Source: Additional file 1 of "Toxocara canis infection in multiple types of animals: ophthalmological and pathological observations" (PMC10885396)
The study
The authors give C57BL/6 mice, Mongolian gerbils and Brown Norway (BN) rats infective eggs of the dog roundworm Toxocara canis by mouth, in doses from 1000 to 10,000 eggs, and follow their eyes for two to four months by slit lamp, retinal microscope, fluorescein angiography and tissue sections.

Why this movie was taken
It is part of the live examination of the back of the eye (fundus) in anaesthetised, infected animals with dilated pupils, using a MICRON IV retinal microscope. The images appear to be ordinary colour, with no fluorescent marker described. The file joins recordings from a C57 mouse, a gerbil and a BN rat, shown one after another with the animal named at top left; the first is C57 and the last is BN rat. In the mouse recording the focus is changed to view different depths. The gerbil fundus is dark grey. A small date is printed at the top left. Egg dose, day after infection, frame interval and scale are not given.

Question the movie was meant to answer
Can parasite larvae be seen in the living eye of each species, and if so, where are they and do they move?

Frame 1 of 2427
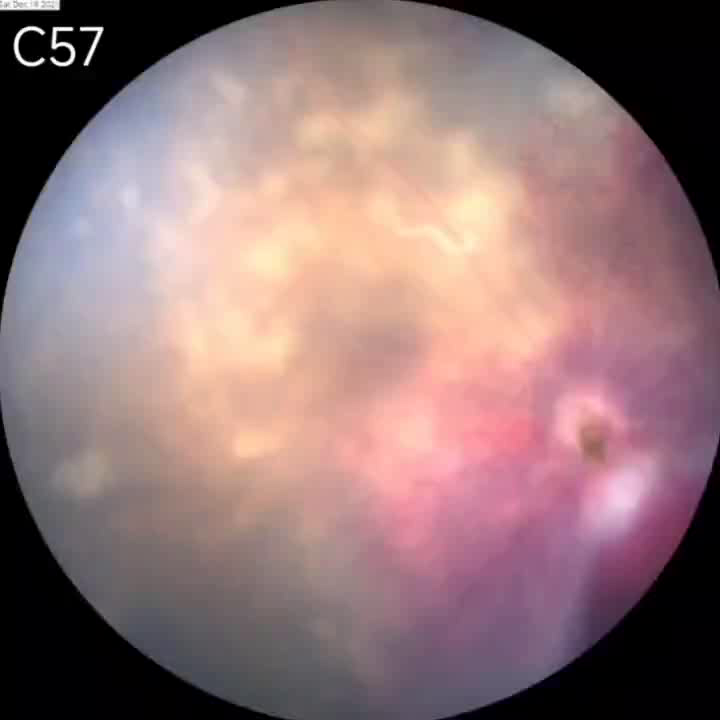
This is the living eye of a C57 mouse, a paratenic host in which *Toxocara canis* larvae survive and wander but do not mature. From other work, swallowed eggs hatch in the gut, and larvae cross its wall and travel by blood through liver and lungs. A few reach the brain or eye, where their movement and shed antigens draw in eosinophils and macrophages. A healthy eye has clear vitreous, and its retinal vessels radiate from the optic disc over an evenly pigmented background. The recording asks whether a larva is visible inside the eye, at what depth, and whether it moves.

This eye looks badly disturbed: cloudy pale patches spread over the central fundus, and I cannot make out a disc or vessel tree. Inflammatory cells and protein in the vitreous, or swollen retina, probably scatter the light, although defocus adds to the haze. The flushed tissue beside the patches could be bleeding or congested vessels, and the dark spot with a pale rim may be clumped pigment in a lesion. A thin, pale, wavy thread among the patches has the slender form expected of a larva, but a vitreous strand or sheathed vessel could look similar. Independent bending or crawling would settle it; one frame cannot.

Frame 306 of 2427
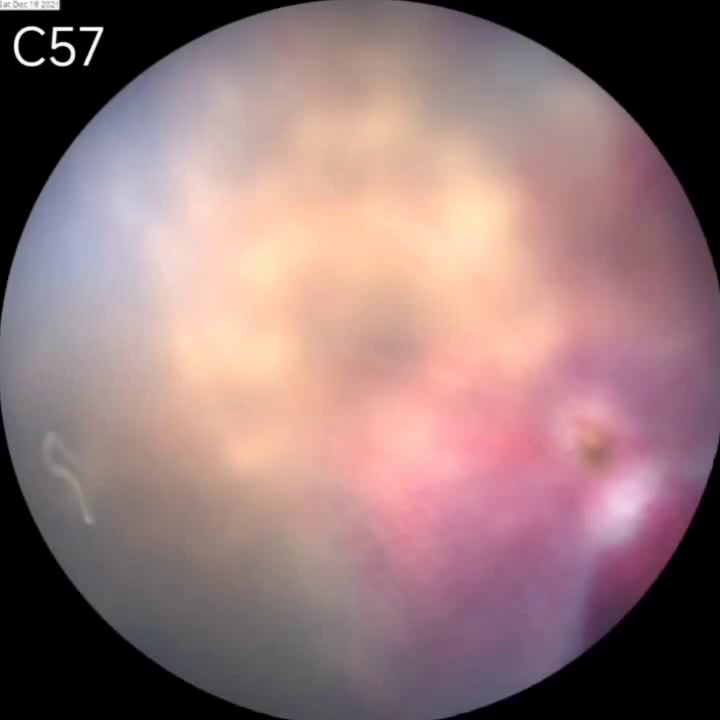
A live larva is bending in front of the retina, most likely in the vitreous. The pale smudge at the edge of the fundus in the first frame was probably this worm out of focus: when the focus leaves the retina and the patches blur, it sharpens into a slender body. It goes from a compact, folded form with glinting turns to a narrow hairpin, then opens into a hooked S, while the lesions stay in place, so eye movement cannot explain the change. Nematodes bend by contracting longitudinal muscle on one side against a pressurised body cavity. Here the larva flexes with little net travel, perhaps because vitreous gel gives poor traction.

The thread among the patches lies deeper. It is sharpest when the patches are sharp and the retinal vessel beside it softens, and it blurs before that vessel does as the focus moves toward the vitreous. It therefore probably lies beneath the vessel, near the level of the patches, which argues against a vitreous strand. It keeps its place and wavy form while in focus, so it could be a resting larva or fixed tissue. Correcting my earlier note, fine streaks converge on the dark spot with a pale rim, which may therefore be the optic disc.

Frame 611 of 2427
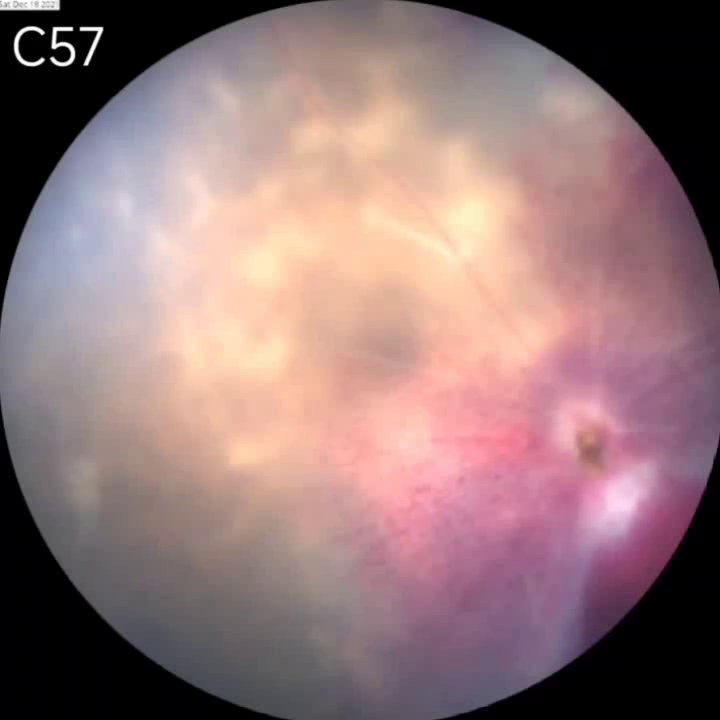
The vitreous larva stays alive and active but goes nowhere. Its hooked end swings open while the kinked midbody and the other end stay in place, so the distance between its ends more than doubles and a longer, shallower wave remains. Its visible length hardly changes, so this is unbending: muscle on the inside of the hook relaxes while the opposite side shortens. With little to push against in vitreous gel, bends probably give little thrust, though cold, anaesthesia of the host or a sluggish larva could also contribute.

The thread among the patches has also changed. It was wavy when last in focus, and when the focus returns to the retina it is a straight rod with the same hooked end, lying in the same place. Its neighbours have not moved and the vessel beside it is as sharp as before, so neither eye movement nor focus explains the straightening. A sheathed vessel or scar would not unbend like this, so the thread is probably a second living larva, lying beneath the retinal vessel.

The free larva blurs to a smudge as a fine red vessel, streaks converging on the dark-centred spot and dark specks sharpen. This strengthens the case that it floats in front of the retina and that the spot is the optic disc. The specks may be displaced pigment or tiny bleeds.

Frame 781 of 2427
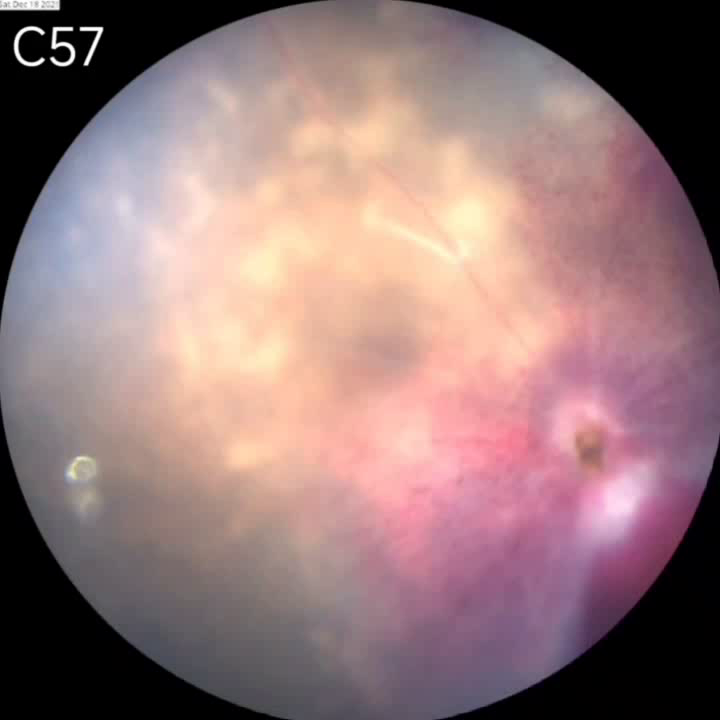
The midbody of the vitreous larva lights up and changes shape, so the worm is still moving without travelling. Where the body was kinked, its blurred smudge sharpens into a bright arc, which then closes into a small refractile ring, while the part beside it stays blurred. Over the later part of this change the retinal vessel and the straight thread remain about equally sharp, so refocusing alone is unlikely to explain it.

One reading is that part of the body has curled into a tight coil by sustained muscle shortening on one side. Another is that the kink has tilted along the line of sight, so that it glints like the folded turns seen earlier, and that the out-of-focus glint spreads into a ring. I cannot separate these. Either way the body probably spans several depths, which refines my picture of a worm lying in one plane in front of the retina.

The thread under the retinal vessel keeps its place and its straightened form throughout, so this larva, if it is one, makes no further visible movement. The surrounding lesions do not change.

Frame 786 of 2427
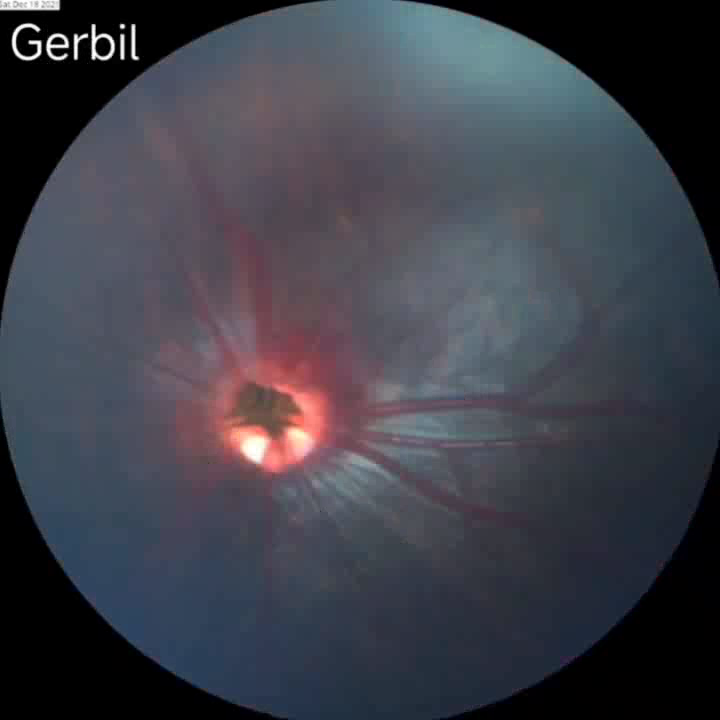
The movie has moved to a second host, the Mongolian gerbil, so the differences from the last view are between animals, not changes over time. This eye keeps more recognisable anatomy than the mouse's: retinal vessels fan out from a bright optic disc, and pale streaks, probably bundles of ganglion-cell axons, converge on it. The dark grey background is this animal's normal fundus, probably because heavy pigment in the retinal pigment epithelium and choroid absorbs light.

The disc's upper edge is blurred by a diffuse red flush, which could be congested vessels, a small bleed or defocus. The pale, hazy retina beside it could be swelling or nerve-fibre sheen. The disc's dark, jagged centre may be pigment or glial tissue, or overexposure. The mouse's dark-centred spot looks similar, giving modest support to its being the disc.

I cannot identify a larva here; small pale specks along one vessel could be light reflected from its wall.

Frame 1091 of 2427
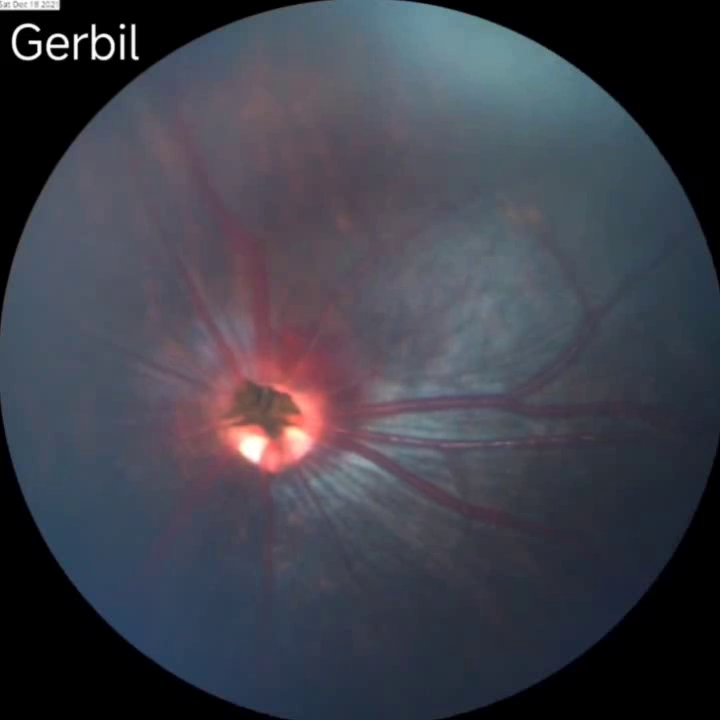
A small larva is probably coiling in place in the gerbil's retina. In the gap between two vessels on the disc's vessel-rich side, a tiny pale body opens from a compact knot into a hook and then a closed loop. It then dims as a thin tail shows on the side toward the disc. The vessels, disc and pale areas around it keep their places, and the glints along the neighbouring vessel hardly alter, so eye movement or focus does not account for it. Bending without travel fits a worm shortening muscle on alternate sides while staying curled. In other work a motile larva was seen by ophthalmoscopy in a gerbil's retina after Toxocara infection (PMC3773411). A shifting reflection from the retinal surface remains possible, because the body is near the limit of what can be resolved.

The pale retina beside the disc resolves into fine streaks fanning along the expected path of ganglion-cell axons, which favours nerve-fibre sheen, although mild swelling could add to the mottled patch between the vessels. The pale specks join into a thin, broken line that stays within one vessel's course, which fits light reflected from its wall. Thin red vessels emerge through the flush at the disc's upper edge, so congested small vessels probably contribute. The flush does not spread, and so gives no sign of active bleeding.

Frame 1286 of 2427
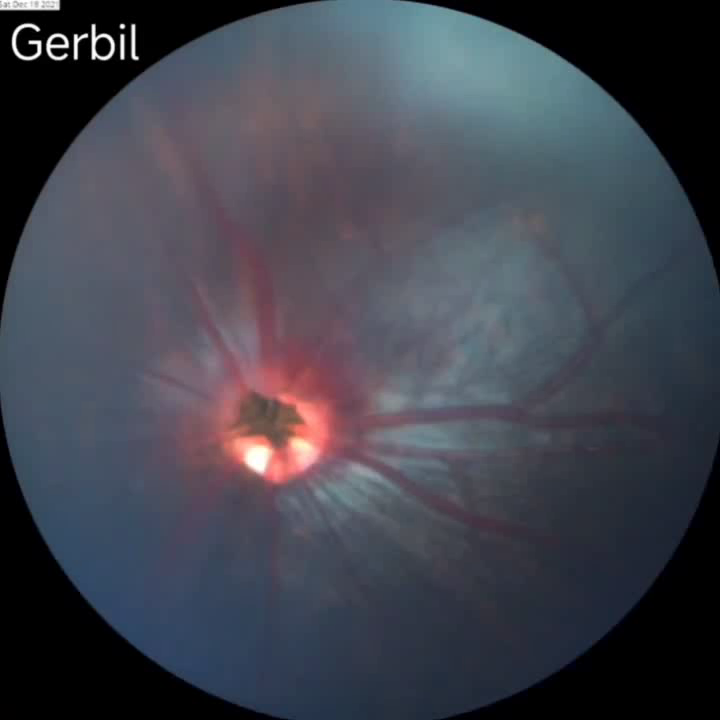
The probable larva in the gerbil's retina stays between the same two vessels but loosens. Its rounded body with a tail toward the disc becomes more compact and brighter, then draws out into a short, bent streak. It does not travel, so it may be resting loosely curled or held in tissue. The change is smaller than before, and a reflection is still not excluded.

The disc, vessels and pale retina stay steady for most of the interval, then begin to shift together at the end as fine detail softens. That shared shift fits a movement of the eye, plus some loss of focus. It also helps explain the broken pale line along one vessel. The line persists while the eye is steady, then largely disappears as the view shifts, leaving only a few glints farther along the vessel. A curved vessel wall reflects light strongly only at certain angles, so this strengthens the case for reflection over a worm or a cuff of inflammatory cells, although blur also contributes.

The flush above the disc blurs without clearly spreading, so there is still no sign of active bleeding. The disc's dark centre largely keeps its jagged outline, but its identity remains unsettled.

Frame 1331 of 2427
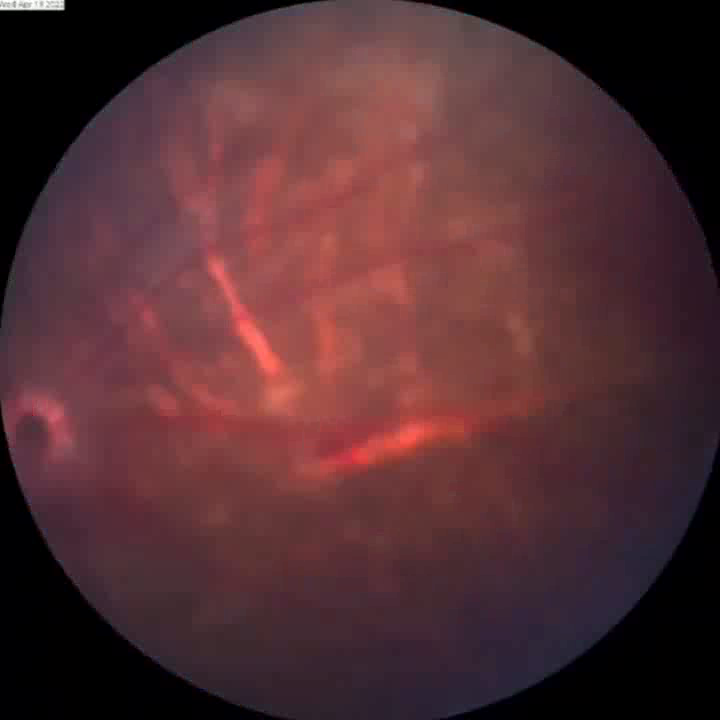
The gerbil's eye turns, and its disc and vessels slide together across about an eighth of the view. The tiny pale body between the two vessels moves with them, still at its own retinal place, so it belongs to the eye rather than to the optics. It is too blurred now to show bending. As the eye turns, the pale patch on one side of the disc dims and streaks on the opposite side brighten. Swollen tissue should not switch sides so quickly, so this strengthens the case for nerve-fibre sheen, which depends on viewing angle. A thin pale line appearing beside the disc is probably also a reflection, though it is too brief to identify.

The last view is another animal, probably the BN rat, although no name is shown yet. Its redder fundus shows broad bands that may be choroidal vessels seen through thin or lost pigment, and the dark-centred ring at the edge may be its optic disc. Two bright, slender segments stand out, one beside a retinal vessel. They could be larvae, but light glinting from vessels, sheathed vessel walls or exposed choroidal vessels fit too. Only independent bending or travel would show that either is a live worm.

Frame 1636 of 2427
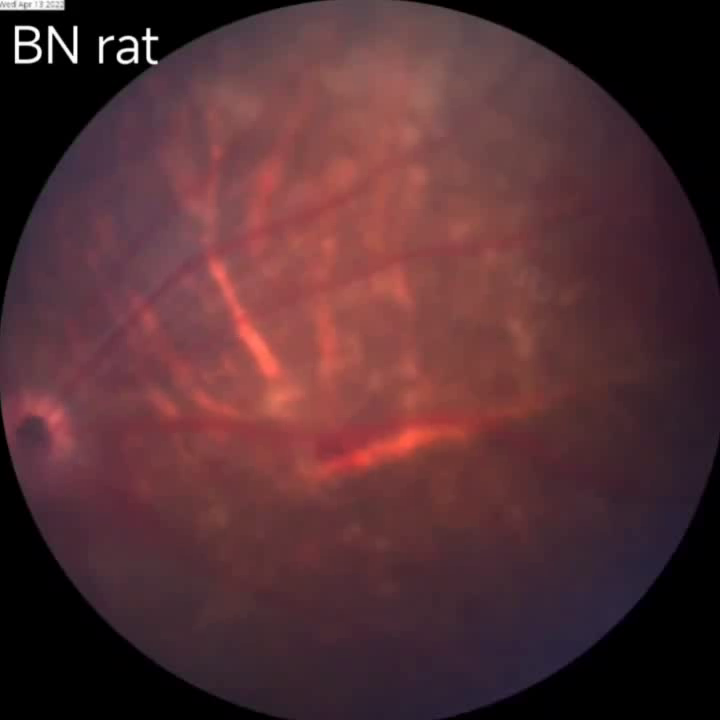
A small live larva is crawling across the middle retinal vessel of the BN rat, now named on screen, well away from the disc. A faint, pale, slender body lies bent over the vessel. One end reaches out past it and turns away, the rest slides across after it, and the worm then gathers into several tight folds a little beyond the vessel. Its centre moves a little over half a body length while the vessels and choroidal bands stay put. The body stays pale where it crosses the dark vessel, so it probably lies at or in front of it. Nematodes advance by passing bends along the body by alternate muscle shortening. The tight folding probably shows the leading end turning repeatedly while the rear keeps arriving.

The two conspicuous bright segments are not moving worms: both keep their place, outline and bends. The upper retinal vessel runs toward the dark-centred ring, which supports its being the optic disc, and it crosses the top of the steeper segment. The middle vessel seems to meet that segment at its dark, narrowed waist. Blood in a vessel lying in front would absorb light there, so this segment is probably a deeper choroidal vessel seen through thin or lost pigment. The other, beside the lower vessel, is less certain. The dark patch next to it does not spread, so there is no sign of active bleeding.

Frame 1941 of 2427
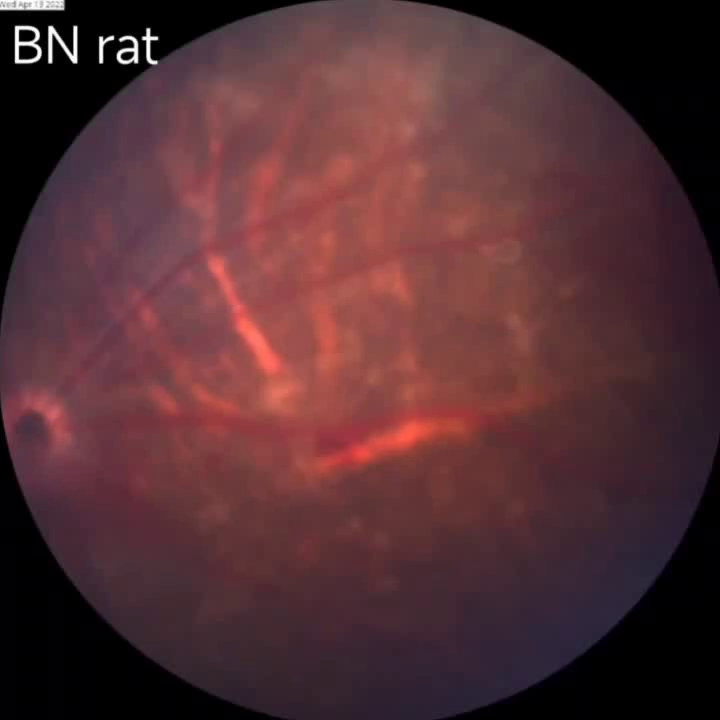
The BN rat's larva reverses and returns to the middle retinal vessel. Its tight folds open into an S as the end nearer the vessel draws out toward it. The body becomes a hook, gives a brief bright glint, bunches into a compact knot and then loosens into a small loop at the vessel's edge. Its centre comes back about half a body length. On the way it slides through the same bends it had made going out, as if backing along its own path. Neighbouring vessels and choroidal bands keep their places, so a shared eye movement cannot explain this, and a drifting vitreous strand would not retrace a path.

The reversal probably means that bending waves now run the other way along the body, a standard nematode response to an obstacle or stimulus; what prompted it here is unknown. The glint may mark a moment when part of the body tilted and reflected more light, so the worm may be changing depth slightly.

The two bright segments keep their outline and bends throughout, which further favours fixed tissue, probably exposed choroidal vessels, over worms. The dark patch does not spread.

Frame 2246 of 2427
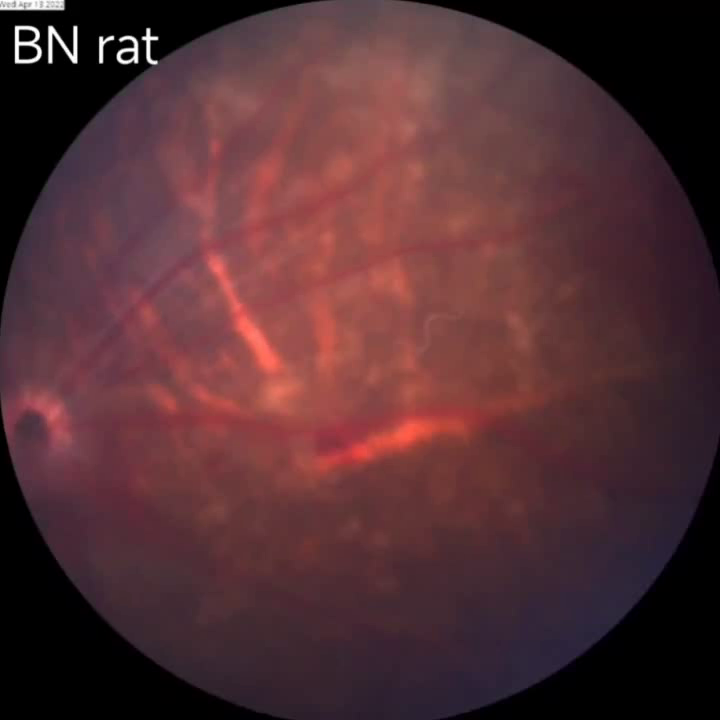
The BN rat's larva now sets off on a sustained crawl. It opens its loop beside the middle retinal vessel into a hook and then an arch across that vessel, leads with one end away from it, and stretches into a shallow S in the retina between the middle and lower vessels. Its centre moves about one and a half body lengths while vessels and choroidal bands stay put. The bends stay nearly fixed in the tissue while the body slides through them, so the rear follows the narrow, winding path that the leading end took. Late on, the leading end seems to stall while the rear draws in, then reappears faintly past a new turn. Its tip is easily lost over bright choroid, so the stall may be only apparent.

Nematodes advance by passing bends along the body against something that resists sideways slip. On a firm surface or in viscous fluid, C. elegans uses bends shorter than its body (PMC4277086), much like those here. Unlike the mouse's free larva, which flexed without travelling, this one therefore has a good grip, probably on the retinal surface or within its inner layers. The arch stays pale where it crosses the dark vessel, which suggests that the worm lies at or in front of it. It leaves no visible bleeding or lasting track.

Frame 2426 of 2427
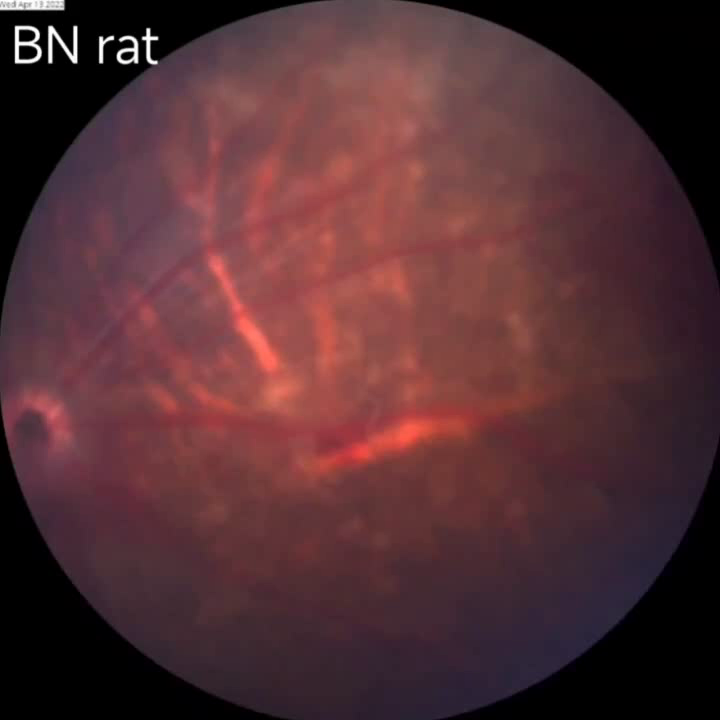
The BN rat's larva keeps crawling across the region between the middle and lower vessels, heading toward the lower vessel and the disc. Its S-shaped body slides forward through bends that stay nearly in place, as on the earlier stretch. The leading end then almost stops, bends round in a tight U away from the disc, and swings down to the edge of the lower vessel. The rear is drawn through the same U, leaving the worm as a faint S that ends at the vessel. Its centre covers a little more than one further body length. The vessels and choroidal bands stay fixed, so this is the worm's own travel, and the repeated progress along one narrow path strengthens the case that its bends find grip in or on the inner retina.

The turn is probably steering by stronger muscle shortening on one side. The body looks briefly shorter as it turns and dimmer at the end. It could be tilting or sinking deeper, though low contrast beside the bright choroidal segment could also hide part of it. I see no lasting track or fresh bleeding, so the movement itself causes no visible damage here.

Together, the recordings show a larva flexing in the mouse and one travelling in the rat, with a probable second larva in the mouse and a probable curled one in the gerbil.

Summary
*Toxocara canis* larvae stay alive without maturing in paratenic hosts such as rodents; from other work, blood carries some to the eye. They move by shortening muscle on one side of a pressurised body, and travel only where something resists sideways slip. No frame interval is given, so times are frame numbers.

In the mouse (frames 1 to about 781), one larva, probably in the vitreous, unfolds into a hooked S by frame 306, relaxes into a shallow wave by 611 and shows a glinting ring at its midbody by 781, with little travel. A thread among the pale patches, beneath a retinal vessel, straightens between about 140 and 600 and is probably a second larva.

In the gerbil (about 786 until shortly before 1331), a tiny pale body between two vessels changes from knot to loop to bent streak without leaving its place, probably a curled larva.

In the BN rat (about 1331 to 2426), a faint larva crosses the middle retinal vessel and folds up by 1636, backs to the vessel by 1941, then crawls about two and a half body lengths to the lower vessel.

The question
The movie answers mostly yes. In the mouse, a larva at the edge of the fundus bends independently of the lesions (1 to 306, 306 to 611), and focus places it mostly in front of the retina; the deeper thread changes shape at matched focus. In the rat, a larva moves throughout (1331 to 2426), probably on or in the inner retina, since it stays pale across a dark vessel, though its depth is not proven. In the gerbil the answer is probable only: the small body is the strongest independent change in that fundus, but a reflection is not excluded. Elsewhere a motile larva was reported in a gerbil retina (PMC3773411). Without a scale or frame interval, speed cannot be measured.

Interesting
First, the mouse's free larva flexes in place, while the rat larva slides through bends that stay fixed in the tissue, its rear following its leading end and even backing along its own path. Retina may give grip that vitreous gel does not. I have good confidence in the contrast but low confidence in the cause, since host and worm also differ. Live OCT could fix depth, and isolated larvae could be filmed in vitreous and on retinal explants.

Second, the mouse eye probably holds two larvae at different depths. The thread and the pale patches come into focus together, beneath the retinal vessel, which argues against a vitreous strand. In human nematode retinitis, grey-white outer-retinal patches are thought to be reactions to a subretinal worm (PMC6934636). Confidence is moderate, because the straightening happened while the thread was out of focus. Longer fixed-focus recording, then sectioning, would test it.

Third, the rat larva crawls without visible bleeding or a lasting track, whereas the mouse fundus is heavily marked by patches that do not change. Damage may depend more on host inflammation than on movement. Confidence is low, with one animal each and unknown dose and infection time. Repeated imaging at matched doses, with eosinophil and macrophage staining, could test this.

